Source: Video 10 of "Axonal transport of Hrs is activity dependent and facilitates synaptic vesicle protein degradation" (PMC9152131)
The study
The authors use live imaging of cultured rat hippocampal neurons to study how Hrs, an ESCRT-0 protein that sorts membrane proteins for degradation, moves in axons, and whether neuronal firing and kinesin motors affect this.

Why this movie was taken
It is one of a set of four comparing a control shRNA with shKIF13A1, an shRNA that lowers the kinesin KIF13A (to about 50%), each with vehicle (DMSO) or with bicuculline plus 4-aminopyridine (Bic/4AP), drugs that raise firing. This one is shKIF13A1 after 2 h of Bic/4AP, as printed in the frame. Neurons, 13-15 days in vitro, grow in microfluidic chambers that separate axons from cell bodies. Single panel, greyscale: the signal is EGFP-Hrs, delivered by lentivirus together with the shRNA. Time-lapse epifluorescence, 40x objective, one frame every 5 s, 50 frames, clock 0 to 245 s. No scale bar is visible in the frames. The caption does not say on which side the cell body lies.

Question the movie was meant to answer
How do Hrs puncta behave in axons with reduced KIF13A after 2 h of Bic/4AP?

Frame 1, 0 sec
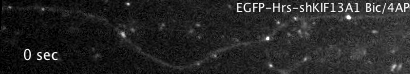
These axons carry EGFP-Hrs, which reports where the cell is placing its ESCRT-0 machinery. Hrs is normally partly cytosolic and partly bound to early endosomes, where it recognises the lipid PI3P and ubiquitinated membrane proteins. It then recruits later ESCRT complexes that package this cargo into multivesicular bodies for degradation. Axonal microtubules point their plus ends away from the soma, so kinesins carry such vesicles outward and dynein carries them back.

Here bicuculline blocks GABA-A inhibition and 4AP blocks potassium channels, so the network has been driven to fire for 2 h. The shRNA has meanwhile roughly halved KIF13A, a kinesin-3 that is a candidate motor for Hrs vesicles. The test is whether Hrs vesicles still move with less of it.

At the start, both Hrs pools seem present: a faint, continuous signal fills one long, winding axon, probably cytosolic Hrs, and roughly eight to ten discrete puncta sit along it, probably Hrs-bearing endosomes. They are unevenly spaced and differ in brightness, so Hrs load or vesicle clustering probably varies. A short stretch of a second process carries two more, while scattered spots elsewhere cannot be assigned to a visible axon. One frame cannot show which puncta move, and the soma's direction is unknown, so any movement could not be called anterograde or retrograde.

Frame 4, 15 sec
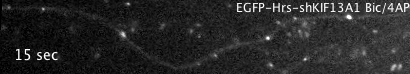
The Hrs-bearing endosomes in this axon are holding their places: over 15 s, every punctum that can be followed along the long process stays put, including the brightest ones and the dimmer ones between them. The two on the second process also stay where they were. Fast microtubule motors typically carry axonal vesicles at roughly 0.5-1 µm/s, so a sustained run would have covered several micrometres, and none is seen. Very short or slow movements could still be missed.

These endosomes are therefore probably paused or anchored, perhaps at presynaptic boutons, with motors absent, inactive or balanced against each other. Reduced KIF13A would fit, but so would ordinary pausing, since many axonal endosomes rest for long periods. This short window cannot separate the two without the control shRNA movie. The faint puncta vary slightly in brightness, no more than frame-to-frame noise, so there is no sign of Hrs being gained or lost.

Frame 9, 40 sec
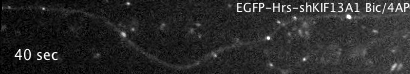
The Hrs endosomes remain parked. Over another 25 s, the bright puncta on the long axon and the two on the second process keep their positions to within frame-to-frame jitter, and no new punctum crosses the bare stretches between them. About 40 s without a run makes a chance brief pause in every endosome less likely and favours lasting retention, by tethering or by low motor engagement. It still does not single out the loss of KIF13A, because dynein-driven runs are missing too and the control's stationary fraction is unknown.

The bright puncta also hold roughly steady intensity, so there is no clear net gain or loss of Hrs on these membranes. Individual molecules could still be exchanging with the cytosolic pool, which would be invisible here without bleaching. The faintest punctum, near the axon's bend, is now hard to separate from the axonal signal, but at its level noise or focus could explain this, so it is not evidence of departure or Hrs release.

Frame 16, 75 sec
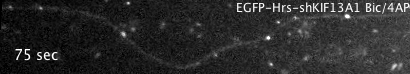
Most Hrs endosomes stay parked, but the retention is not absolute. One small punctum on the long axon, between the endmost punctum and the brighter one where the axon starts to bend, steps away from that brighter neighbour by about its own width. It moves mostly between 40 and 45 s, then holds its new place to 75 s, while the bright punctum at the bend stays fixed. The brightest punctum, toward the axon's other end, begins to shift slightly toward the bend from about 70 s. Brief motor pulls against a tether, or vesicles shifting within a varicosity, could explain both. Without knowing the soma's side, neither kinesin nor dynein can be credited.

On the second process, one of the two puncta abruptly loses peak brightness at 45-50 s, but it stretches along the process at the same moment and keeps about nine tenths of its total signal. Its neighbour and the long axon stay sharp, so a general focus change is unlikely. A cluster of Hrs vesicles has probably loosened there, without clear Hrs release; a local tilt of the process remains possible.

The faint punctum near the bend is visible again at 45-50 s, so its earlier fading was probably noise or focus. No long run appears, so these endosomes can shift locally without sustained transport.

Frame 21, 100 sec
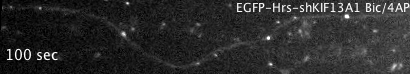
The Hrs endosomes stay nearly parked through these 25 s, and none crosses the bare stretches of axon. The brightest punctum completes its short shift toward the bend by about 80 s, roughly half its own width in all, and then rests. The endmost punctum has been creeping slowly toward its neighbour since about 20 s, also by less than its own width. The small endosome that stepped at 40-45 s has stayed at its new site, so that step was a brief shift followed by renewed retention, not the start of a run. These endosomes thus shift in both directions along the same axon, which a single dominant motor would not predict.

The faint punctum near the trough of the bend is clearer from about 85 s, but it has not moved. Because it appears and fades in place, a small change in focus or noise is likelier than new Hrs recruitment. The second process shows no clear rebrightening, and the punctum that stretched there stays spread. One spot off the visible axon shifts slightly at 90-95 s and largely returns by 100 s, probably confined jiggling.

At 100 s, then, local confinement remains the rule despite 2 h of raised firing. Reduced KIF13A could contribute, but only the control movies can show that.

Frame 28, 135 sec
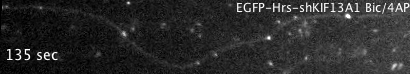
Two Hrs endosomes on the long axon are displaced locally while the rest stay parked. The small endmost punctum holds still to 110 s, then by 120 s lies one to two of its own widths farther from its neighbour, and it shifts only slightly more by 135 s. The neighbour keeps its place, so field drift is not the cause. This is a second short step that slows almost to rest, in the same direction as the step at 40-45 s, and it reverses the endmost punctum's own slow creep. At the other end, the brightest punctum rests to 125 s and by 135 s has begun to move back away from the bend, undoing part of its shift at 70-80 s. Brief motor engagements that soon fail or meet a tether could produce such moves, as could movement within a varicosity. The soma's side is unknown, so neither kinesin nor dynein can be credited.

The other axonal endosomes shift no more than the jitter, and none makes a long run. On the second process, the punctum that had spread at 45-50 s becomes compact again by about 120 s, as if a loosened cluster had drawn back together. The brighter punctum there looks somewhat dimmer by 135 s, but focus could explain that. Some capacity for movement therefore remains, and these few steps do not show what reducing KIF13A has done.

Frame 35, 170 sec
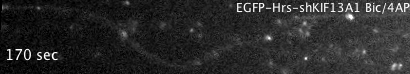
Most Hrs endosomes stay parked through these 35 s, and no long run appears. The small punctum that stepped at 40-45 s, however, creeps up to about its own width farther in the same direction after 150 s, toward the axon's endmost punctum. The brightest punctum, near the opposite end, keeps moving outward until about 165 s. It began this before the image blurred, and it ends almost its own width from its resting place of 80-125 s, slightly beyond where it started. Its image also lengthens along the axon, so it may be a cluster whose members are separating a little. The puncta between these two hold, so uniform field drift is unlikely. Weak motor pulls against tethers, or movement within varicosities, could explain both shifts.

Fading by 165-170 s is probably not Hrs release: the axon and several puncta blur together while some spots elsewhere sharpen, as a focus change would produce. On the second process, the brighter punctum fades sharply at this time while the other stays compact and becomes bright, so focus probably contributes there too.

Confinement with occasional short displacements persists, but its dependence on KIF13A remains untested without the control movies.

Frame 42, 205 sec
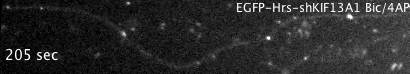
One small Hrs endosome near the far end of the long axon reverses, so its displacement is partly reversible. The punctum that had stepped away at 40-45 s and crept farther after 150 s moves back toward the bend by roughly its own width, mostly between 190 and 200 s, and then rests. The endmost punctum edges the same way by only a fraction of its width, and more gradually. The gap between the two therefore widens, and the bright punctum at the bend does not move. The two are not simply being carried together by one sliding stretch of axon. A separate motor pull, recoil on a tether or local slackening fits better, but none identifies kinesin or dynein.

A faint punctum on the rising side of the trough also slips slightly toward the trough at 205 s, but one frame is weak evidence. The brightest punctum stays at the outward position it reached by 165 s, now that the axon is sharp again, which confirms that its shift was real. No endosome makes a long run.

The long axon sharpens from 175 s, which supports focus as the cause of most of the earlier fading. The second process's originally brighter punctum recovers only in part, so focus may not explain all of its loss. Retention with small, reversible excursions remains the pattern here.

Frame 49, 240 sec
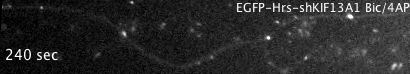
The Hrs endosomes remain confined, with a few more short displacements and no long run. The small punctum on the rising side of the trough, whose slip at 205 s rested on one frame, edges slightly further toward the trough by about 220 s and then holds, a little more than its own width from its old place. That strengthens the case for real movement. The endmost punctum creeps back toward its neighbour by about half its width between 220 and 235 s. Another small punctum, lying just beside the axon past the bright one beyond the trough, shifts by about half its width in the opposite direction. The bright puncta stay fixed, so field drift cannot explain these shifts.

Off the visible axon, one spot moves by about its own width between 225 and 235 s, then stops. Brief motor pulls against tethers, or local sliding of thin processes, could produce these moves.

On the second process, the originally brighter punctum now fades to about half of its starting total signal, while its neighbour stays compact and bright and the bright axonal puncta lose a fifth at most. Hrs may be leaving this membrane, part of a cluster may have gone, or the process may have tilted out of focus; no departing vesicle is seen. Across 240 s, the endosomes shift locally but are not seen making sustained runs; only the control movies can tie this to KIF13A.

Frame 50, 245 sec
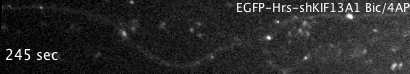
The Hrs endosomes stay parked in this last 5 s. The bright puncta at the bend and beyond the trough keep their places, as does the small one on the trough's rising side, so its earlier slip ended in renewed retention.

The faint punctum nearer the trough almost vanishes, and the endmost one and the bright one at the bend dim. The axon blurs at the same time while some spots off it sharpen, so a focus change explains this better than departure or Hrs release.

Over 245 s, then, these axons hold their Hrs endosomes nearly in place after 2 h of raised firing, allowing a few short, sometimes reversible shifts but no visible long run. Too little KIF13A to sustain transport would fit, yet KIF13A is only about halved, dynein-type runs are missing too, and one field contains few puncta. Attributing the immobility to KIF13A needs control shRNA axons under the same stimulation, and the vehicle movies are needed to judge the effect of firing.

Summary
Hrs gathers ubiquitinated membrane proteins on PI3P-rich early endosomes and starts ESCRT sorting toward degradation. In axons, kinesins carry such vesicles toward plus ends, away from the soma, and dynein carries them back. Here network firing has been raised for 2 h while KIF13A is about halved. From 0 to 40 s, EGFP-Hrs endosomes along the long axon stay parked above a faint, probably cytosolic pool. One small endosome steps at 40-45 s, creeps further after 150 s and returns most of the way at 190-200 s; the endmost one steps at 110-120 s and later creeps back. The brightest endosome shifts toward the bend at 70-80 s and back past its starting place at 130-165 s. Another small one slips toward the trough at 205-220 s. Each move covers about one or two widths at most, and no endosome makes a visible long run. The bright endosomes at the bend and beyond the trough keep their places to 245 s, so retention dominates, probably through tethering or low motor engagement. Most brightness changes accompany blurring, but one endosome on the second process loses about half its signal.

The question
With reduced KIF13A and 2 h of Bic/4AP, Hrs puncta in these axons are mostly stationary, with a few short, often reversible shifts and no sustained run. The movie shows this behaviour clearly: compare the bright puncta at 0, 40, 135, 205 and 245 s, and the exceptions at 40-45, 70-80, 110-120, 130-165, 190-200 and 205-220 s. It answers the wider question of cause only partly. Under other work from this approach, firing raises the bidirectional and anterograde motility of Hrs vesicles [PMC11871287]. In the study's control-shRNA movie under the same stimulation, one endosome runs about eight of its widths away from the soma in about 20 s and another moves about four widths and comes back, while others stay parked. In the vehicle movie with this KIF13A shRNA, most are parked and one shifts about two widths. That contrast fits a need for KIF13A, but it is one axon field per condition with few puncta. The soma's side is unknown here, and very brief movements could be missed.

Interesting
1. On the second process, one punctum stretches along the process at 45-50 s while keeping about nine tenths of its signal, then becomes compact again by about 120 s. It may be a cluster of Hrs vesicles that loosens and regathers. Confidence is moderate for the change in shape, low for the cause. Super-resolution or a second endosome marker would test it.

2. Short shifts run both ways along the long axon, and several reverse. Neighbours move separately, so one sliding stretch of axon cannot explain them all. Opposing motors pulling against tethers could. Confidence is moderate for the movement, low for the cause. Marking the soma's side and acutely inhibiting dynein would help.

3. Brightness does not predict immobility: the brightest endosome shifts twice, while the next brightest stay fixed. Its image lengthens during the second shift, so it may contain several vesicles. Confidence is moderate, because its peak is near saturation. Co-imaging a presynaptic marker would test anchoring at boutons, and photobleaching would show whether Hrs exchanges there.

